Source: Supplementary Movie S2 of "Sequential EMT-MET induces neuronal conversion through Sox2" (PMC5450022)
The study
The authors culture mouse embryonic fibroblasts (MEFs) in a defined, serum-free "5C" medium (DMEM/F12, N2, bFGF, LIF, vitamin C and 2-mercaptoethanol), used as the induction step of a chemical neuronal conversion protocol, and study what happens to the cells in this step.

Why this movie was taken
It is one of three live-imaging movies used to follow individual cells and their descendants. The authors sort cells by shape: neuron-like (length-to-width ratio over 5, at least two neurite outgrowths), shrunken (small, nearly spherical, high nucleus-to-cytosol ratio), MEF-like (large, low nucleus-to-cytosol ratio) or unclassified. MEFs come from 13.5-day ICR mouse embryos; the methods give Matrigel-coated 6-well plates and about 20,000 cells per well for tracing. Single panel, transmitted light, no fluorescent marker. Pictures were taken about every 60 min; hour 0 is the change from serum medium to 5C. The printed clock (hours:minutes:seconds) runs from 0 to about 338 h. Scale bar 100 µm.

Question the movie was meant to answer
How do the shape, number, division and movement of the cells change, if at all, over two weeks in 5C medium?

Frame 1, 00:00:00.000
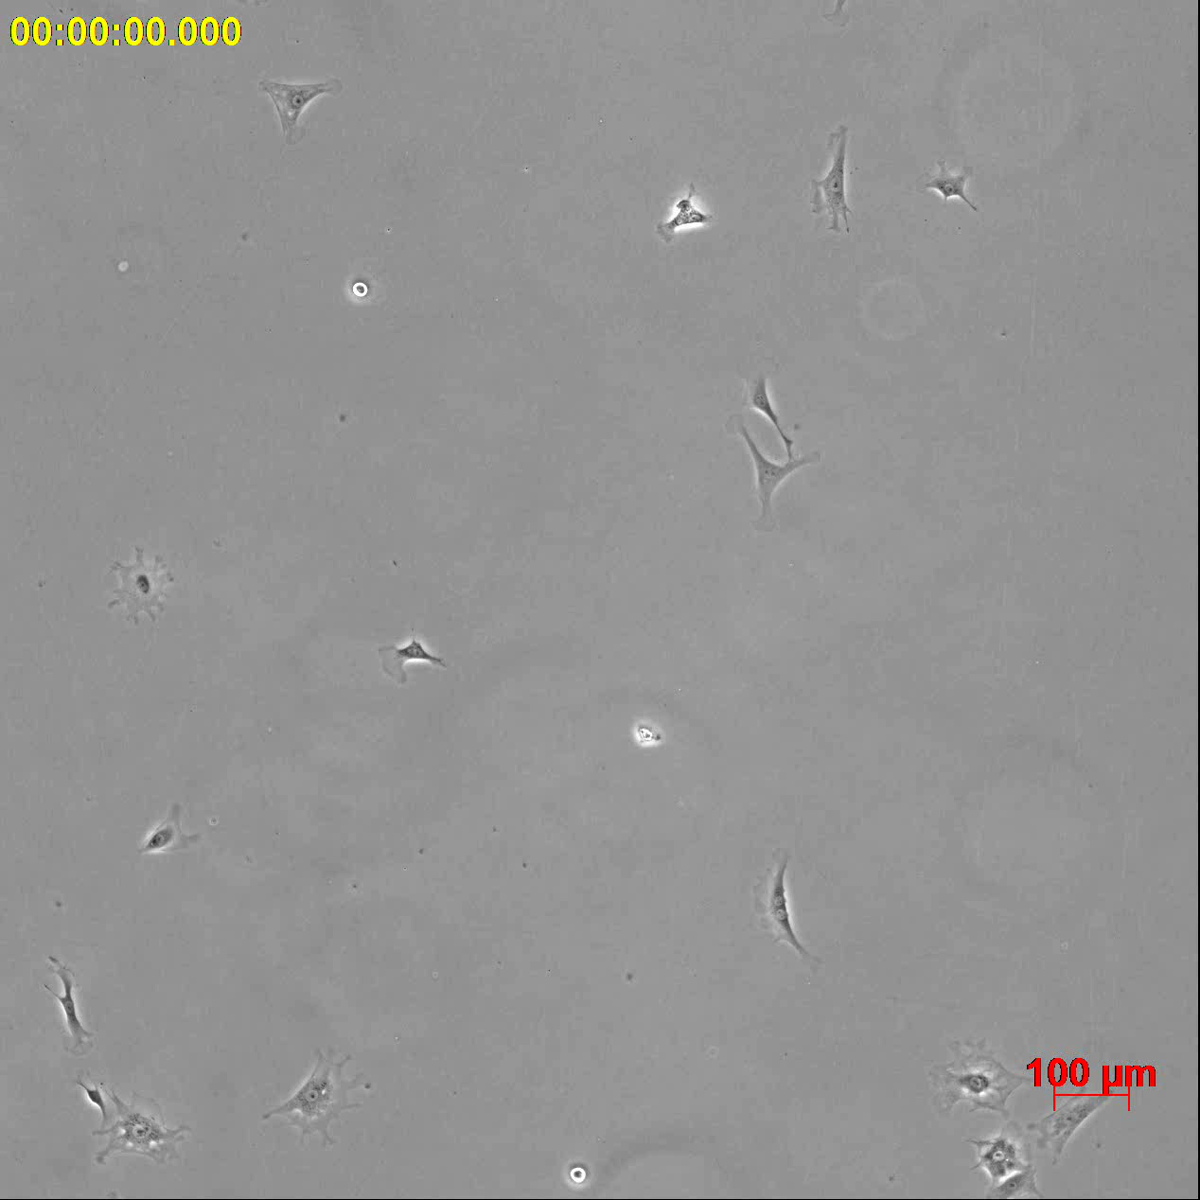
Mouse embryonic fibroblasts are migratory mesenchymal cells that grip the matrix through integrin adhesions, push out actin-driven lamellipodia and pull in their rears by actomyosin contraction. Serum normally supports this by supplying mitogens such as PDGF, LPA, which activates RhoA and contractility, and adhesion proteins. The 5C medium removes serum and leaves bFGF and LIF as the growth signals, with N2 supplying insulin and transferrin. The experiment asks whether fibroblasts simply persist under these conditions, or whether they die, divide, shrink or take on neuron-like shapes.

At hour 0 the cells reflect their serum history, since there has been no time for a response. About twenty attached cells lie far apart, mostly without neighbours, so division and movement should be traceable and contact inhibition is slight. The population is already mixed, as expected from a whole-embryo preparation: some cells are broad and thin with spiky margins, some are triangular with fan-like lamellae, and a few are slender and bipolar. Elongation alone is therefore not evidence of conversion. Two neighbouring cells touch through a thin process. Three compact, phase-bright bodies are poorly spread; they could be dying, unattached or mitotic cells, and one frame cannot distinguish these.

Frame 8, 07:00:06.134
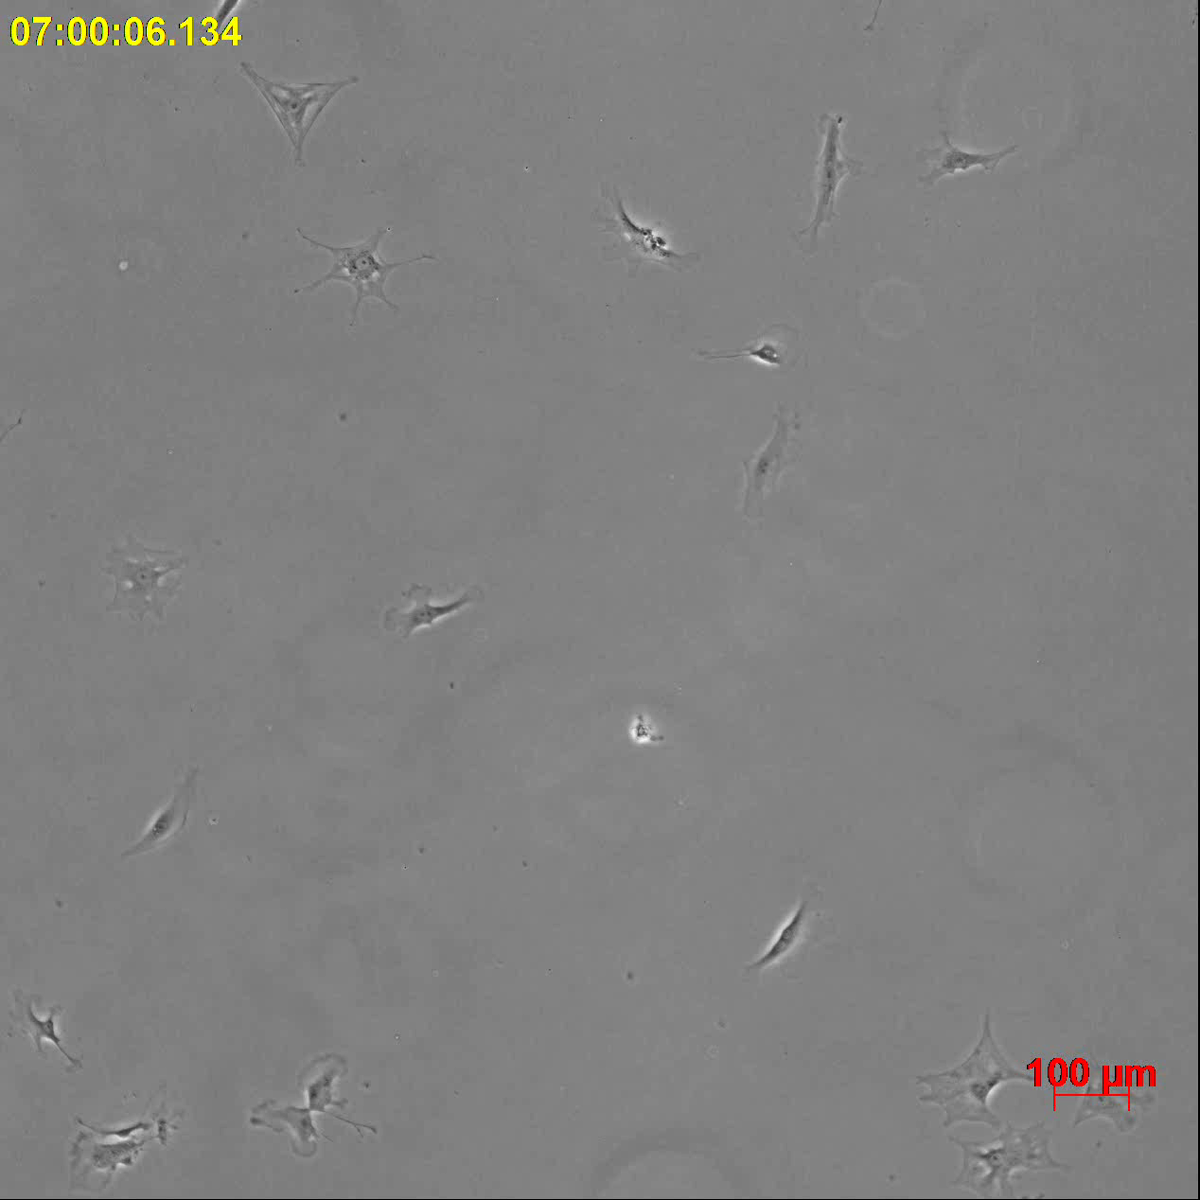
The fibroblasts keep their adhesion and motility machinery working through the first seven hours without serum, and there is no wave of death or shrinkage. One of the three compact bodies resolves into a living cell: it spreads within the first hour into a single star-shaped cell and stays so, probably by integrin binding to Matrigel laminin and collagen IV. A second leaves its place by hour 2, so it was probably loose; the third never spreads and is probably dying or debris.

Shape is highly reversible. The spindle cell in the lower half shortens and rounds up for some hours, then elongates along a new axis, as expected when actin-driven protrusion and rear contraction repolarise a cell. Another wanders roughly 100 µm away and largely returns. The touching pair separates, meets again and parts, one cell now trailing a thin tail. That tail resembles a neurite but is probably a retracting rear. Near the lower edge, a single broad flat cell at 6 h is, one hour later, two bodies joined at a narrow waist, each with its own lamella. These are probably daughters of a division completed between pictures; the rounding itself falls in the gap, so one cell pulling in two directions is not excluded.

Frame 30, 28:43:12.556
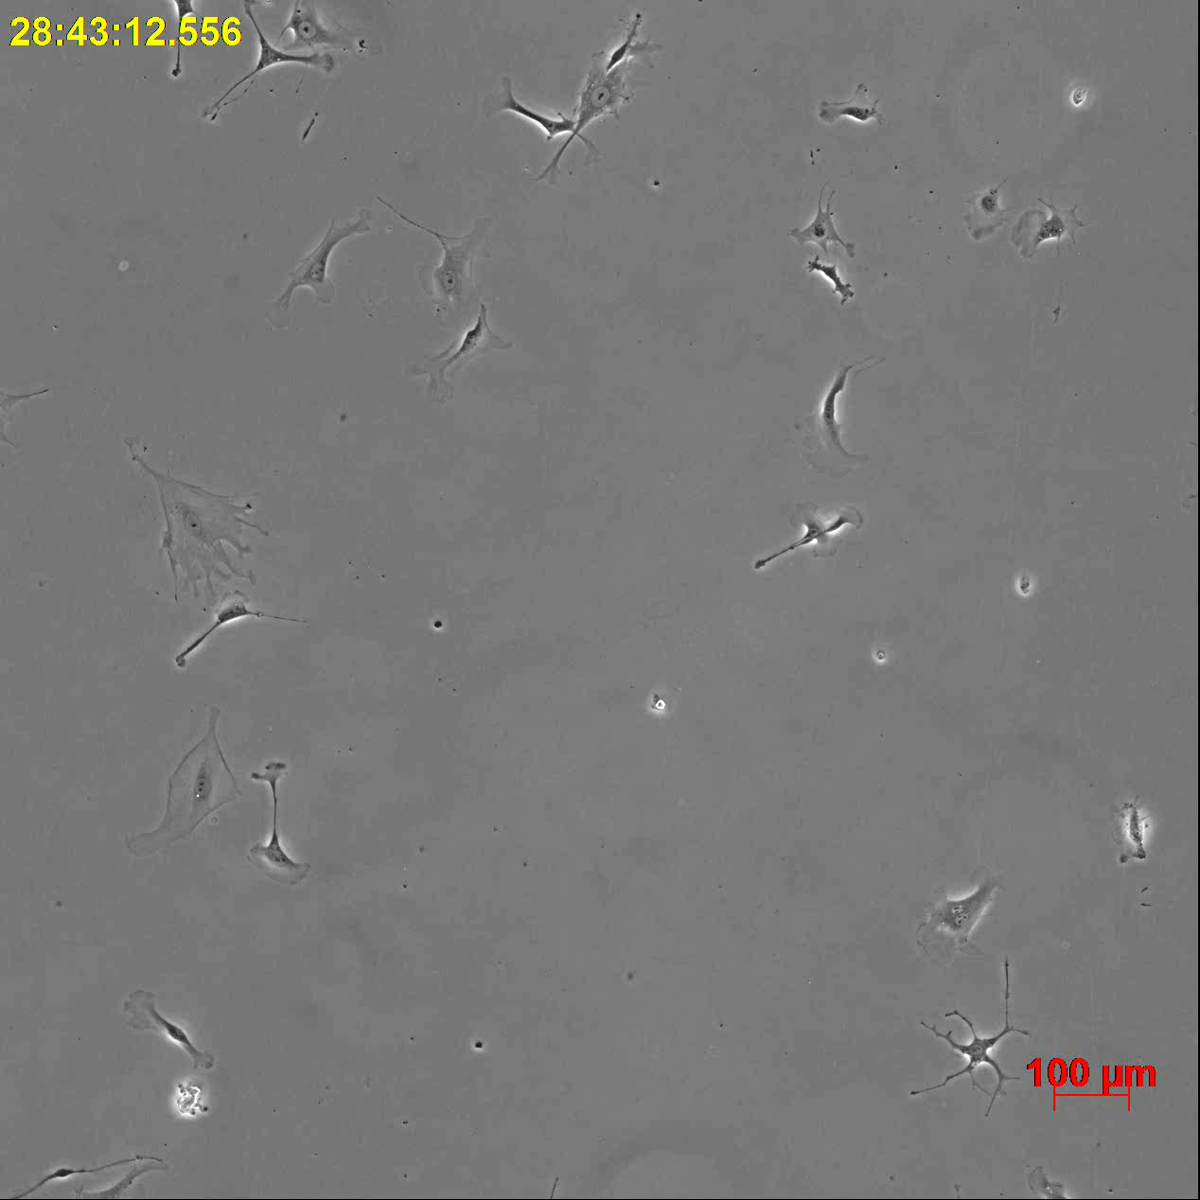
Over the next 22 hours the fibroblasts divide as well as migrate, and there is no culture-wide loss of cells. The clearest case is the wandering cell left of centre: spread at 19.7 h, it is round and phase-bright at 20.7 h, begins to put out a lamella at 21.7 h, is two touching cells at 22.7 h and two separate migrating cells an hour later. That two-hour sequence fits mitotic rounding, cleavage and respreading, probably supported by bFGF and insulin. The two-lobed object near the lower edge is two separate cells by 8 h. Near the upper right, a spindle becomes a two-lobed phase-bright body at about 25 h and then two small neighbours, probably another division. Attached cells rise modestly, to roughly 27, though edge traffic contributes.

Rounding alone is a poor sign of division. The same wandering cell also rounds at 11 h and re-spreads as one cell, and the lower-right spindle is compact behind a broad lamella for much of 9–15 h, then elongates without yielding a second cell.

Fates differ. Two cells on the left spread into large, flat MEF-like forms, while the lower-right stellate cell loses its lamella, leaving a small body with thin branched arms. Low Rho contractility or retraction around anchored tips could explain this without neuronal identity. A blistered cell at lower left is probably apoptotic, and the never-spread body shrinks further.

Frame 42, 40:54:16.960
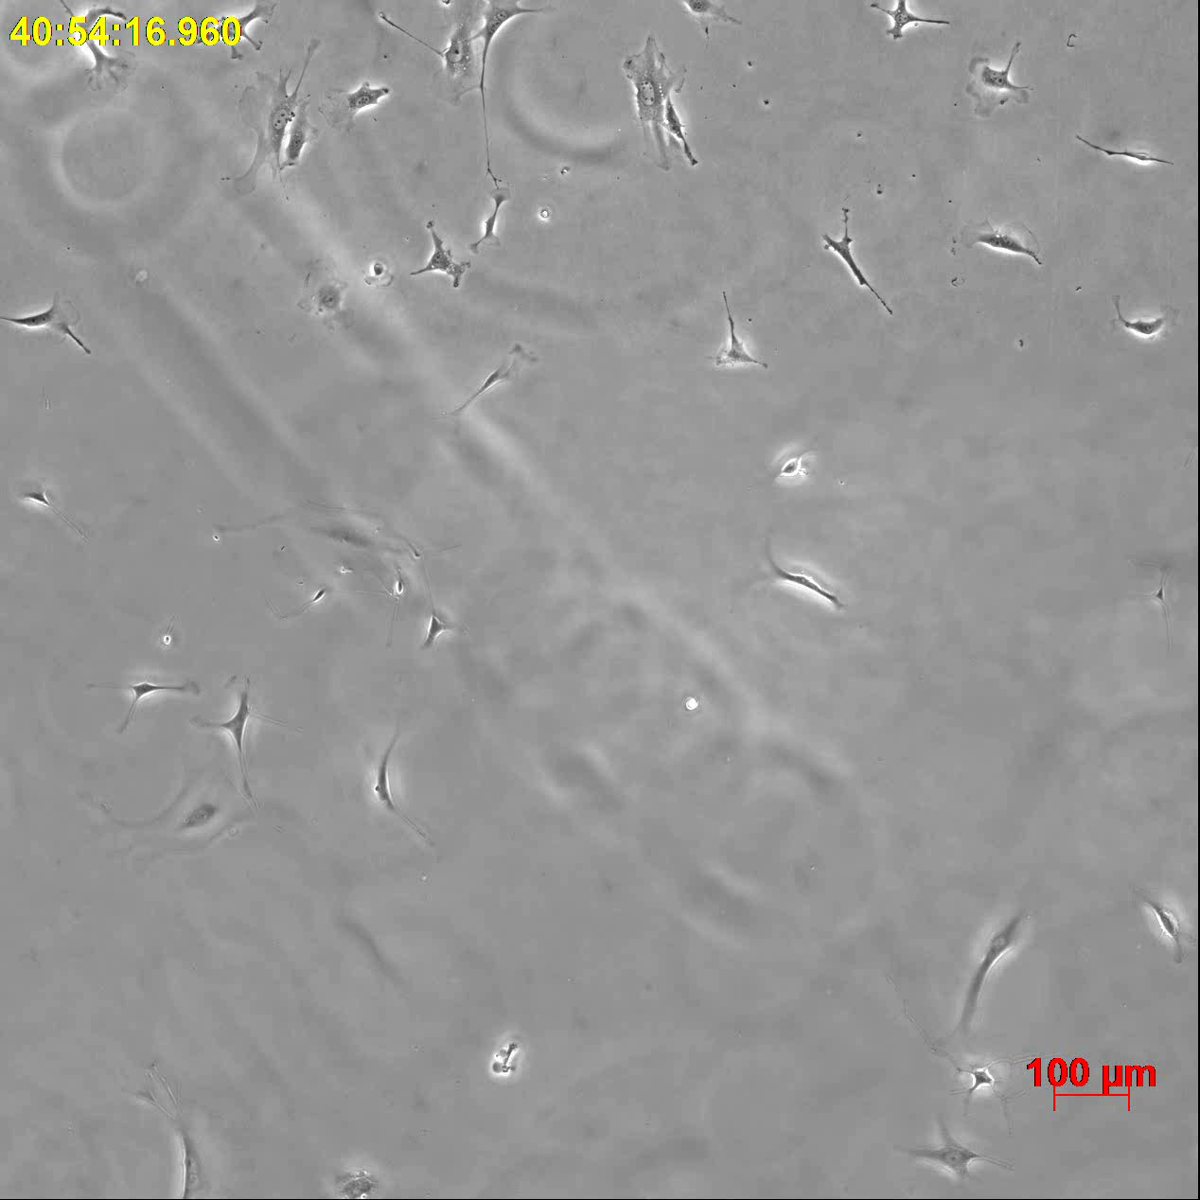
Two kinds of change appear together: fibroblasts keep dividing, and very small slender cells enter the scene. At lower left, a compact spindle at 31 h becomes a blebbed, phase-bright sphere at 32 h and two joined, spreading cells at 33 h, the sequence expected of mitosis. Roughly 40 attached cells replace about 27, with edge traffic adding to division. A rounded cell right of centre at about 39 h re-spreads as one cell beside an existing neighbour, so rounding there was not division.

Left of centre, several tiny phase-bright bodies lie on ground that was empty an hour earlier, at about 30 h, just after an irregular clock step. Two of them send out fine processes within about an hour and can be followed to 41 h. Crawling in that fast is unlikely, so they probably settled from suspension when the plate was handled. Their small bodies set them apart from the fibroblasts, whose own thin tails form and vanish as they move; lineage is unknown.

Broad cells persist near the top, and one flat cell at left stays almost in place, trailing long, poorly resolved edges. The lower-right stellate cell keeps its site with long thin arms. The view and optics changed at about 30 h, so halo brightness and some identities are unreliable.

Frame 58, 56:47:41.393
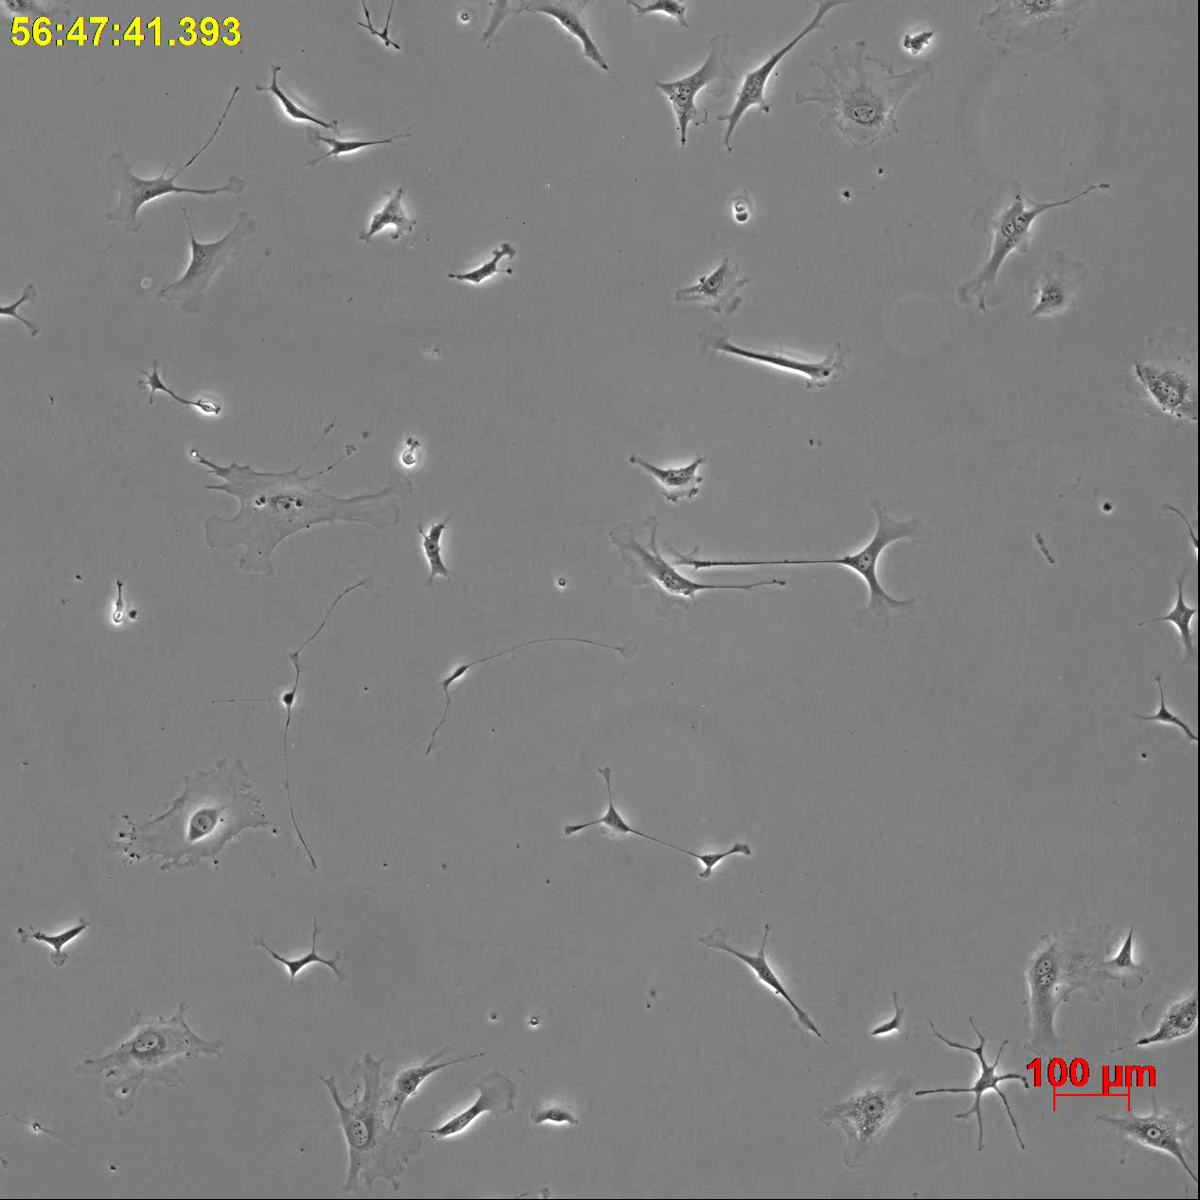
The fibroblasts keep repolarising, dividing and diversifying, with flat and neurite-like cells now side by side. About 50 to 55 attached cells replace roughly 40, though the clearer optics after about 53 h reveal thin cells. Below centre, a lone triangular cell at 55 h draws up into a lobed, phase-bright body at 56 h and is two small cells joined by a thin strand at 57 h. That is probably a division, with the strand a remnant of their connection.

At left, the two tiny-bodied cells keep their slender form throughout. They can be followed hour by hour as their bodies move and their processes lengthen, shorten and turn; by 57 h one spans nearly 400 µm tip to tip and the other trails a curved process of roughly 300 µm. They fit the authors' neuron-like shape. Persistence over this whole interval separates them from fibroblasts, whose thin extensions often appear and collapse within hours as retracting tails, and points to more stable, probably microtubule-supported shafts. No fibroblast is seen turning into either cell. The lower-right stellate cell keeps its site and has about six thin arms.

The flat left cell also persists, broad and ragged-edged. Its earlier wispy edges were probably lamella poorly resolved by the optics, so 5C is not pushing every cell toward slenderness.

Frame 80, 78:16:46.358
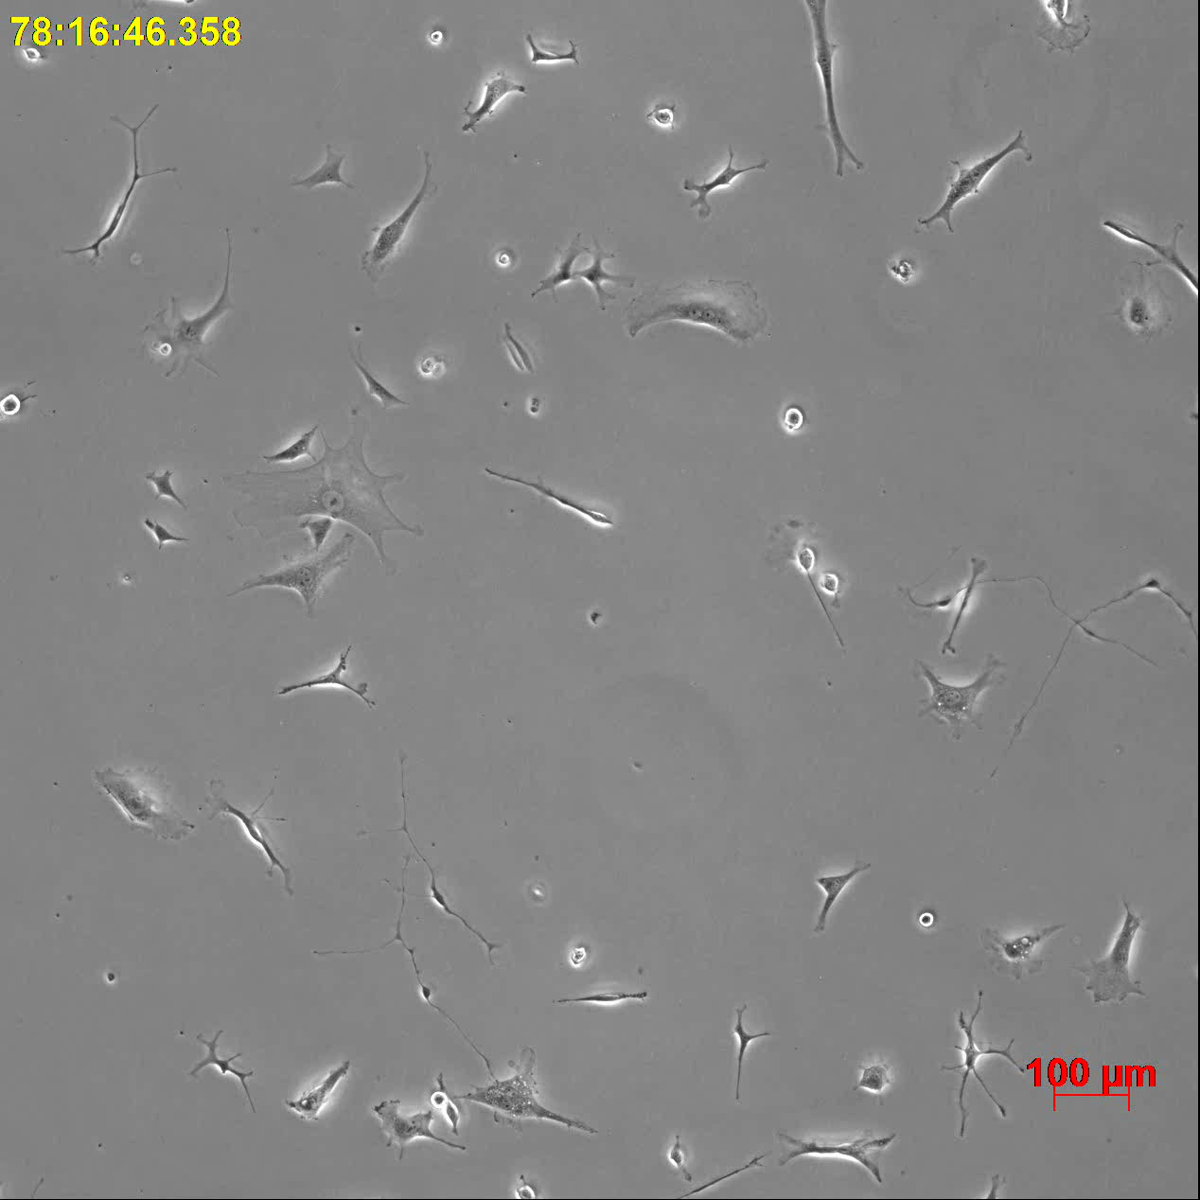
Two small-bodied populations now hold their form among changeable fibroblasts. The slender pair at lower left shift their bodies and rebuild long, thin, branched processes over 21 hours, each still spanning about 300 µm, and a similar cell near the right edge, present by about 61 h, persists too. Microtubule-supported processes with body translocation would fit. They could be neural or glial-lineage cells already in the embryo preparation rather than converted fibroblasts.

The second kind is compact and multiplies. Above the ragged flat cell at left, one small cell at 62 h is two phase-bright bodies pressed together at 63 h and two respread cells at 64 h. One settles against the flat cell; the other becomes a spindle that, between 76 and 77 h, is replaced by two small cells joined by a thin strand. Division under bFGF and insulin is the simplest explanation, giving three small cells by 78 h. The lineage starts small, so nothing here shows a broad fibroblast shrinking into it.

Shape alone still misleads: a six-armed cell near the centre at 71 h is not recognisable there by 74 h. Attached numbers have roughly levelled near 50, and more cells are rounded, some blistered, so death or detachment may offset division elsewhere. The lower flat cell at left holds its broad form for most of the interval, then draws in and polarises.

